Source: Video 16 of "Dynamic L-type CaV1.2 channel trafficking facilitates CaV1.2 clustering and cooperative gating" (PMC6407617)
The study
The authors express fluorescently tagged CaV1.2 in tsA-201 cells (a human embryonic kidney-derived line), film the channel-containing structures inside the cell and near its surface, and test how their movement relates to the cytoskeleton, channel clustering and channel activity.

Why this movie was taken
It follows a large ovoid CaV1.2-containing structure in a vehicle-treated live cell, marked by cyan arrows. Red is CaV1.2-RFP, co-expressed with β3 and α2δ subunits. Green is FM 1-43, a membrane dye (1 µM) perfused into the bath after about 10 time points and used to mark the plasma membrane; overlap of red and green appears yellow. Single merged panel, an enlarged region, from two-colour spinning-disk confocal stacks (0.5 µm z steps) shown as maximum-intensity projections. 94 frames, about 2.4 s apart; printed clock runs from 0 to 223.2 s. Scale bar 5 µm.

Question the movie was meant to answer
Does the large CaV1.2 structure interact with the plasma membrane, and what happens to it over time?

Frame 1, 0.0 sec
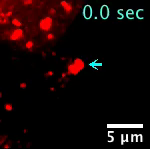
CaV1.2 is a voltage-gated calcium channel whose pore-forming subunit is made in the endoplasmic reticulum. There β subunits such as β3 promote its export, and α2δ supports its trafficking and surface expression. The channel then travels in membrane carriers, inserts into the plasma membrane where it can admit calcium, and is later retrieved by endocytosis for recycling or degradation. These kidney-derived cells overexpress all three subunits, so the large channel-rich bodies may partly reflect high expression.

At the start, the tagged channel is concentrated in discrete compartments of very different sizes. The thicker cell body holds several large bodies within a dim, diffuse channel signal, probably reticulum or other unresolved membrane, while small puncta are scattered through the apparently thin periphery. The arrowed structure lies out there, beyond the visible edge of the diffuse signal. It is roughly 2.5 µm long and slightly two-lobed, far larger than a single transport vesicle, so it could be a cluster of vesicles, an enlarged endosome or two abutting compartments.

FM 1-43 has not yet been added, so the cell boundary is unmarked and membrane contact cannot be judged. Once perfused, the dye will fluoresce on inserting into exposed membrane, testing whether this body meets the surface, though a projection can also overlay structures at different depths.

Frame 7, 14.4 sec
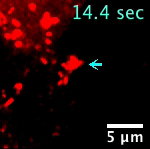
The large CaV1.2 body is being remodelled, probably by exchanging membrane with smaller carriers, rather than travelling as a fixed package. It becomes angular within seconds, while its outward tip stays almost in place, as if held by a tether or confined by the cell edge. On its inner side, channel-bearing puncta line up by 2.4 s. By 9.6 s a nearly continuous tail 2–3 µm long joins the body, and by 14.4 s it has resolved into separate pieces close by. This could be a tubule pulled out by motors along a microtubule and then cut, or carriers queuing on a shared track; direction of cargo flow is unclear.

Smaller carriers reposition too fast to follow individually at 2.4 s intervals. Two peripheral puncta meet and appear as one by 9.6 s, but projection cannot prove fusion. FM 1-43 is still absent, so surface contact remains untested.

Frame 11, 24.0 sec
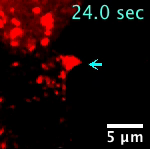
The large CaV1.2 body stays anchored at the periphery while small channel-bearing carriers gather on its inner side, so it behaves more like a docking or sorting site than a moving cargo. Its outward tip remains nearly fixed, and by 24.0 s it has become a wedge almost 3 µm long, with no obvious loss of size as the puncta multiply nearby. The swarm could therefore be arriving from the cell interior, although simultaneous budding and fusion would look similar.

The former tail is now a row of separate carriers reaching about 4 µm from the body along a sharp boundary, beyond which almost no channel signal appears. That favours carriers sharing a track or lining the cell margin over a single tubule being cut. The wedge may likewise be squeezed into a corner of the cell.

Peripheral carriers briefly look elongated, as real tubules or through motion during the z-stack, whereas the large cell-body compartments mostly hold position. FM 1-43 is not yet visible, so surface contact remains untested.

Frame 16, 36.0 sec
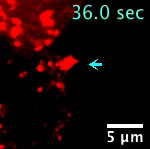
The large CaV1.2 body keeps trading contacts with small carriers while staying anchored at the periphery, its outward tip drifting inward by only about 0.5 µm. The swarm condenses into a clump beside it by 28.8 s, and at 31.2 s the body stretches toward the clump as if joined. By 33.6 s the body is compact with the clump against its inner side, and by 36.0 s the clump is gone and the body is longer. The body may have absorbed some carriers, but dispersal and a change of shape fit equally well.

One carrier a few micrometres inward barely moves for about 10 s while its neighbours rearrange, suggesting motor-driven runs mixed with tethering. Small carriers reappear along the same margin up to 10 µm away, supporting a shared track or edge.

In the cell body, a linked column becomes separate compartments by 33.6 s, through fission or the parting of touching bodies. FM 1-43 still shows no clear membrane outline, so surface contact remains untested.

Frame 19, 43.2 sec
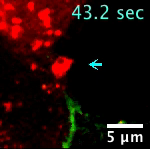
FM 1-43 has now reached the cell and is inserting into exposed plasma membrane. A thin stained line appears at 38.4 s and by 43.2 s extends about 8 µm along the lower margin, with fine outward branches, perhaps filopodia or retraction fibres. It runs just outside the small CaV1.2 carriers, supporting the idea that they lie near the cell edge. Its upper end stops roughly 2 µm short of the large body. The cell-body edge is also unstained, so missing dye beside the body does not yet rule out contact.

Meanwhile, the body stretches inward into a rod almost 4 µm long at 38.4 s, shortens with a knobbed inner end and several adjoining carriers at 40.8 s, then becomes broad, with fewer carriers beside it and a dim centre near its outer side. It has probably gathered in some carriers, by clustering or fusion. The dim spot could be a lumen or a gap between packed vesicles. One carrier below the body has a faint dye overlap, too weak to show endocytosis.

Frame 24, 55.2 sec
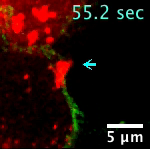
The large CaV1.2 body now lies against dye-marked plasma membrane, the first direct support for surface contact. FM 1-43 labelling reaches its lower edge by 45.6–48.0 s, and by 55.2 s the body has a lower limb running beside the stained membrane, making it nearly 4 µm long. Overlap is confined to a thin rim. This fits a mainly intracellular compartment pressed against the surface, not one opened to the bath, although saturated channel signal could hide weak dye.

The limb occupies the place where separate carriers sat at 43.2 s, and a strand of carriers along the inner side at 50.4 s is mostly gone by 52.8 s. Both suggest clustering or fusion, as does loss of the dim centre by 48.0 s, though repacking is possible.

Patchy dye also spreads along the lower edge of the thick region toward the body. What I called one cell's body and thin periphery may instead be two touching cells, with the body near their junction; a sloping surface on one cell is the alternative.

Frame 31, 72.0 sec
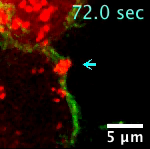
The large CaV1.2 body is shedding its limb as separate carriers, so material now leaves it along the cell margin. The limb thins and lengthens beside the dye-marked membrane by 60.0 s, its leading end creeping at about 0.25–0.3 µm/s, and by 62.4 s it has broken into pieces, the foremost about 0.75 µm/s ahead of where the tip had been. A slow stretch followed by a faster run is compatible with microtubule motors pulling against a tether. The carriers then slow and cluster against the membrane about 3.5 µm from the body, probably tethered there; insertion of channels cannot be seen. Because the limb separates so readily, my earlier suggestion of fusion is weakened: at least part was probably a temporary cluster.

The body, now about 2.4 µm across, stays where two FM 1-43-marked edges converge, supporting lasting surface contact and, with dye now on both sides of the thick region, the two-cell interpretation. Its faint dye signal has risen since 55.2 s and by 72.0 s reaches its inner side, about 2 µm from the cell's outer edge, a depth at which the cytoplasm just below is unstained. That favours early dye uptake, although sloping membrane at the junction could add to it.

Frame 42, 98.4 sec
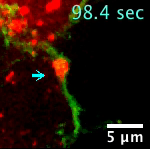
The large CaV1.2 body is taking on the membrane dye while it becomes more closely associated with the plasma membrane. FM 1-43 signal through most of it rises sharply between 76.8 and 81.6 s and then holds to 98.4 s, while several large compartments deeper in the thick cell show little dye. At the body's inner side, about 2 µm from the cell's outer edge, the dye is far above that in the cytoplasm at the same depth just below, so stained membrane lying above or below it is unlikely to explain the signal. FM 1-43 inserts into the outer layer of exposed membrane and in many cells is internalised mainly by endocytosis (PMC10601989). The body has therefore probably received endocytosed membrane or been briefly continuous with the surface; which of these is not resolved.

Its outward point pulls in by nearly 1 µm after 86.4 s. The body becomes a teardrop about 3 µm long, with FM 1-43-marked membrane along its outer side and its narrow end meeting the stained margin. It may be settling against the membrane or being pulled along it.

The shed carriers spread along the margin, reappear near the body by 86.4 s, and are mostly gone by 93.6 s. Some may have rejoined it, but dispersal or fusion with the surface is also possible. In the thick cell, a column of compartments reaching the boundary at 76.8 s separates, showing that such alignments are transient.

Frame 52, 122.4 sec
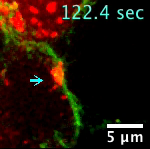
The large CaV1.2 body is creeping along the plasma membrane and flattening against it, rather than detaching. Over 24 s its centre shifts roughly 1 µm along the margin, away from the cell junction. The teardrop becomes an elongated body with a nearly straight outer face by 117.6 s, lined by a thin FM 1-43-marked rim. The dyed edge beside it also draws inward by about half a micrometre and straightens, so actomyosin tension or membrane flow may be carrying the body. At about 0.04 µm/s it moves far more slowly than the earlier shed carriers.

FM 1-43 keeps accumulating in the body, and by 120.0–122.4 s one spot on its inner side is at least as bright as the stained margin although it lies almost 2 µm in from the cell's outer edge. Many compartments in the thick cell still show little dye. A bright internal focus is hard to explain by overlying membrane and points to a dye-loaded, probably endocytic, compartment within the body. The intense channel signal persists as a compact mass, so wholesale dispersal into the surface is not seen.

Small carriers gather again on its inner side. By 122.4 s a short tail joins its lower end and a separate carrier sits against the membrane just beyond, probably renewed exchange, though the direction is unclear.

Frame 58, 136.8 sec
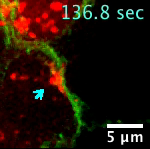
The large CaV1.2 body is spreading along the plasma membrane and beginning to come apart there. An upper piece rich in FM 1-43 overlap pinches away against the membrane at 129.6 s, then appears reconnected by 132.0 s. From 132.0 s a lower limb grows down the stained margin, where small carriers had lined up earlier. By 136.8 s the body has a core under 2 µm wide, with a ragged upper part and a tapered limb hugging the membrane, about 4.5 µm end to end. This could be channel-bearing membrane being delivered into or along the surface, or vesicles unpacking beneath it as the earlier limb did; fusion is not resolved.

The dye is not shared evenly among the parts. The bright dye focus on the inner side stays with the body until 134.4 s, and by 136.8 s the strongest dye lies in the ragged upper part, shifted about 1 µm toward the junction, while the core holds less. Dye-rich and dye-poor units separating in this way suggests that the body is a cluster of distinct compartments, only some of them carrying endocytosed membrane.

Deeper inside, channel carriers form a row pointing toward the body by 136.8 s, probably along a shared track, though their direction is unclear.

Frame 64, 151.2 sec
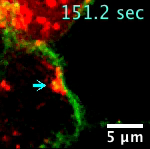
The large CaV1.2 body releases its lower limb along the plasma membrane, then re-forms against the surface. At 141.6 s the limb is still attached. By 144.0 s it is gone and a separate carrier lies against the stained margin about 3.5 µm from the body, then is lost from view by 146.4 s. If the carrier came from the limb tip, it travelled at roughly 0.5–0.6 µm/s, within the range of the earlier shed carriers, which suggests motor transport of pieces beneath the membrane. Its disappearance could be fusion, movement away or dispersal.

The ragged upper pieces meanwhile gather into a compact wedge by 144.0 s, and a new limb thickens upward along the margin, making the body about 4 µm long. The body thus keeps its place while its parts turn over, as expected of a clustered, membrane-tethered compartment. The dye-rich part rejoins it at the same time: by 144.0–146.4 s FM 1-43 forms a distinct bright bead at the inner corner, brighter than the stained margin and nearly 2 µm from the cell's outer edge. Overlying membrane would not form such a bead, so a dye-loaded compartment within the cluster is the likelier reading.

The deeper row of carriers drifts inward rather than reaching the body, so it was not visibly supplying it.

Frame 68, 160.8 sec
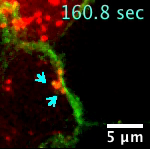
The large CaV1.2 body is breaking into separate units at the plasma membrane. It holds its wedge-and-limb shape through 158.4 s, then within one 2.4 s step resolves into an inner piece about 1.3 µm across, a smaller piece at the lower margin and a thin upper strand ending in a bead on FM 1-43-marked membrane. Such a quick separation fits clustered compartments losing their links better than slow division of one large vesicle. The bright channel area falls by roughly a third in that step while the neighbouring cell's compartments are unchanged, so bleaching does not explain it. Some channel membrane may have entered the surface, moved away or simply thinned out along the margin, but no fusion is resolved, and an earlier break was followed by reassembly.

FM 1-43 is often strongest at the body's inner corner, up to about 1 µm from the stained edge, and persists in the inner piece. Because the cytoplasm at that depth is otherwise unstained, this supports dye uptake by endocytosis.

Farther inside, an elongated compartment resolves into two puncta by 160.8 s, so coming apart is not unique to the membrane-associated body.

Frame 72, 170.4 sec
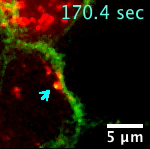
The large CaV1.2 body has partly regrouped, so the break at 160.8 s was not a final dispersal. Its inner and lower pieces reconnect by 163.2 s. The body then stretches inward, lower fragments thin out and separate by 168.0 s, and by 170.4 s a compact core about 1.4 µm across has drawn back against the membrane. The core remains smaller than the earlier wedge, with channel signal spread thinly along the stained margin on both sides. That could be channels entering the surface or vesicles unpacking beneath it; fusion is still unresolved.

An FM 1-43-rich spot follows the core's inner tip as it extends and retracts by about half a micrometre. This co-movement favours a dye-loaded, probably endocytic, compartment within the cluster over unrelated membrane in the projection.

By 170.4 s carriers line the inner margin above the core, while a deeper pair moves roughly 1.5 µm toward the edge in about 5 s, so renewed supply is possible, though no arrival is seen.

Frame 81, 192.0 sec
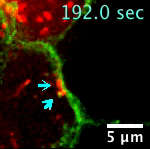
The large CaV1.2 body is again unpacking and regrouping along the plasma membrane instead of dispersing completely. The core splits into two lobes at 177.6 s, and by 182.4 s it anchors a beaded row of carriers stretching almost 5 µm along the FM 1-43-marked margin. Between 187.2 and 192.0 s the outlying beads disappear while the limb next to the core remains, leaving a bent body about 2.5 µm long. Some beads may have rejoined it; others could have fused with the surface or dispersed. The core has also crept about 1 µm farther from the cell junction.

Its FM 1-43-rich part persists through these rearrangements and ends at the inner lower tip, further supporting a dye-loaded endocytic compartment within the cluster. From 172.8 to 180.0 s a separate small carrier bearing both channel and dye sits nearly 2 µm inside the stained margin, so dye-marked channel carriers already occur clear of the membrane, though whether this one left the body was not seen.

Deeper inside, the carrier pair reorganises into a rod whose front advances about 1.5 µm toward the edge from 184.8 to 187.2 s, then pauses. By 192.0 s it trails a thin tail, making it about 3 µm long, probably a tubule drawn along a microtubule. It remains some 4 µm from the body, so delivery is not shown.

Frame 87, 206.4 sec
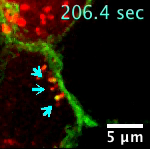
The large CaV1.2 body is breaking into separate carriers, some of which now sit inside the membrane line rather than flat against it. A cleft opens between its upper and lower halves by 199.2–201.6 s and is clear by 204.0 s, as the upper half reaches inward. By 206.4 s no piece exceeds about 1.5 µm, and channel-bearing units are strung over roughly 5 µm. This fits a cluster losing its links, perhaps as motors pull members inward. The earlier break at 160.8 s reversed, so this one may not be final.

FM 1-43 stays with the lower piece's inner end as a discrete spot about 1 µm from the stained margin, and also marks the upper piece. Separated from the membrane by unstained cytoplasm, the spot strengthens the case for endocytic dye uptake, which would mean some pieces carry retrieved membrane.

The deeper rod breaks up by 196.8 s and puncta then appear within 2–3 µm of the body. Some of the scattered carriers may therefore be arrivals rather than fragments. Dye-bearing carriers are present inward of the upper half from 194.4 s, before the cleft is clear, so these need not come from this break-up. Channel insertion is not resolved.

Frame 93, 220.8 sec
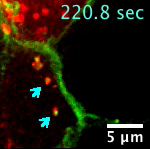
The large CaV1.2 body has now come apart, and its remnants are leaving the plasma membrane for the cell interior. The lower piece keeps its channel-rich end against the margin until 213.6 s, then lets go and travels about 2 µm along and away from it in 7 s. At roughly 0.3 µm/s after a long hold, this looks like release from a tether followed by motor transport. The upper piece thins at the membrane, stretches inward at 218.4 s and rounds up about 1 µm inside it by 220.8 s.

FM 1-43 travels with the lower piece well clear of the stained edge, always beside a channel-rich part. Movement of the dye with its carrier through unstained cytoplasm shows that it is inside the cell: probably an endocytic compartment paired with, or continuous with, a channel carrier.

Other carriers, one dye-rich, regroup about 2 µm inside the margin, so clustering continues without membrane contact. The membrane gains no obvious channel signal, although sparse insertion would escape detection.

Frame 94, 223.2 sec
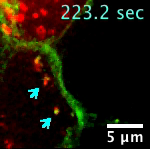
The CaV1.2 body ends the recording as separate carriers inside the cell, with no reassembly at the membrane. The lower piece has paused about 2 µm inside the margin, shifting only about 0.2 µm in this last step, which suggests stop-and-go transport. Its FM 1-43-rich and channel-rich parts remain paired but slightly offset even while it pauses, so motion during imaging is unlikely to explain the whole offset. The upper piece, about 1.5 µm inside the margin, now shows a similar arrangement, as expected if channel carriers are associated with endocytic compartments. A small spot with dye and some channel signal lies just inside the stained margin; similar spots appeared close by at 216.0 and 218.4 s, so it may be a newly formed endocytic carrier lingering there, though its formation was not seen.

Overall, the body made prolonged, close contact with the plasma membrane, took on membrane dye, repeatedly unpacked and regrouped, then dispersed inward. Its loss therefore does not by itself indicate channel insertion; some fusion remains possible. In the neighbouring cell, one large compartment shows a dim centre, possibly a lumen bounded by channel-bearing membrane.

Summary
CaV1.2 channels reach and leave the plasma membrane in membrane carriers. Here the arrowed body, about 2.5 µm long at 0 s, behaved as a dynamic cluster or compartment that exchanged material with smaller carriers. It stayed anchored at the periphery while carriers gathered beside it (24–43 s). FM 1-43 then outlined the cell edge, and from about 48 s the body lay against that membrane, near an apparent junction with a neighbouring cell. It shed carriers along the margin (60–72 s) at speeds compatible with microtubule motors. Dye built up inside it from about 55 s, most sharply at 77–82 s, as it stayed at the surface, and it then flattened and crept along the membrane (98–122 s). It repeatedly unpacked and regrouped there (130–192 s), becoming smaller overall. From about 204 s it separated into pieces, and by 223.2 s its likely remnants sat about 1.5–2 µm inside the margin, paired with FM 1-43. The neighbour's channel compartments also lost about half their bright area after 65 s, so bleaching probably contributed to the dimming. The body lost about nine-tenths of its bright area, partly in sudden steps such as that at 160.8 s, which bleaching cannot explain.

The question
The movie answers this largely. Prolonged, close association with the plasma membrane is well supported: the body abuts FM 1-43-marked membrane from about 48 s, lies flat along it at 122.4 s, and remains there in reduced form at 170.4 s. It also took on membrane dye: signal filled the body, including its side about 2 µm from the cell's outer edge, while cytoplasm at that depth stayed almost unstained. By about 120 s it held an internal dye focus at least as bright as the margin. That implies exchange with surface membrane, by endocytic delivery or transient continuity. Its fate is visible too: it fragments, regroups, and ends as small dye-bearing carriers inside the cell at 223.2 s, consistent with retrieval from the surface. Whether it fused and inserted channels is not answered. No channel signal built up along the membrane, but inserted channels could spread too thinly to detect. Saturated channel signal, the 2.4 s interval and the lack of dye before about 38 s also limit the reading.

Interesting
First, dye-rich and channel-rich parts stay paired but offset as carriers leave the margin (206–223 s), and dye-bearing channel carriers already lie clear of it at 173–180 s. I am fairly confident of dye uptake, since FM 1-43 enters many cells mainly by endocytosis (PMC10601989), and less so of channel retrieval. An extracellular epitope tag labelled before imaging, with Rab5 or Rab11 markers and dynamin inhibition, would test this.

Second, the body breaks and regroups within seconds (129.6–132.0 and 160.8–163.2 s), and its dye-rich and dye-poor parts separate and rejoin (137–144 s), suggesting tethered vesicles more than one large vesicle. I am moderately confident. Super-resolution imaging or correlative electron microscopy could distinguish these, and photobleaching half the body would test membrane continuity.

Third, carriers move at about 0.3–0.75 µm/s along the margin, while the body creeps at about 0.04 µm/s as the adjacent edge straightens. Motors may move the carriers while cortical tension or membrane flow moves the body. The speed difference is fairly secure, the mechanism speculative. Nocodazole and blebbistatin, with microtubule and actin labels, should separate the two.

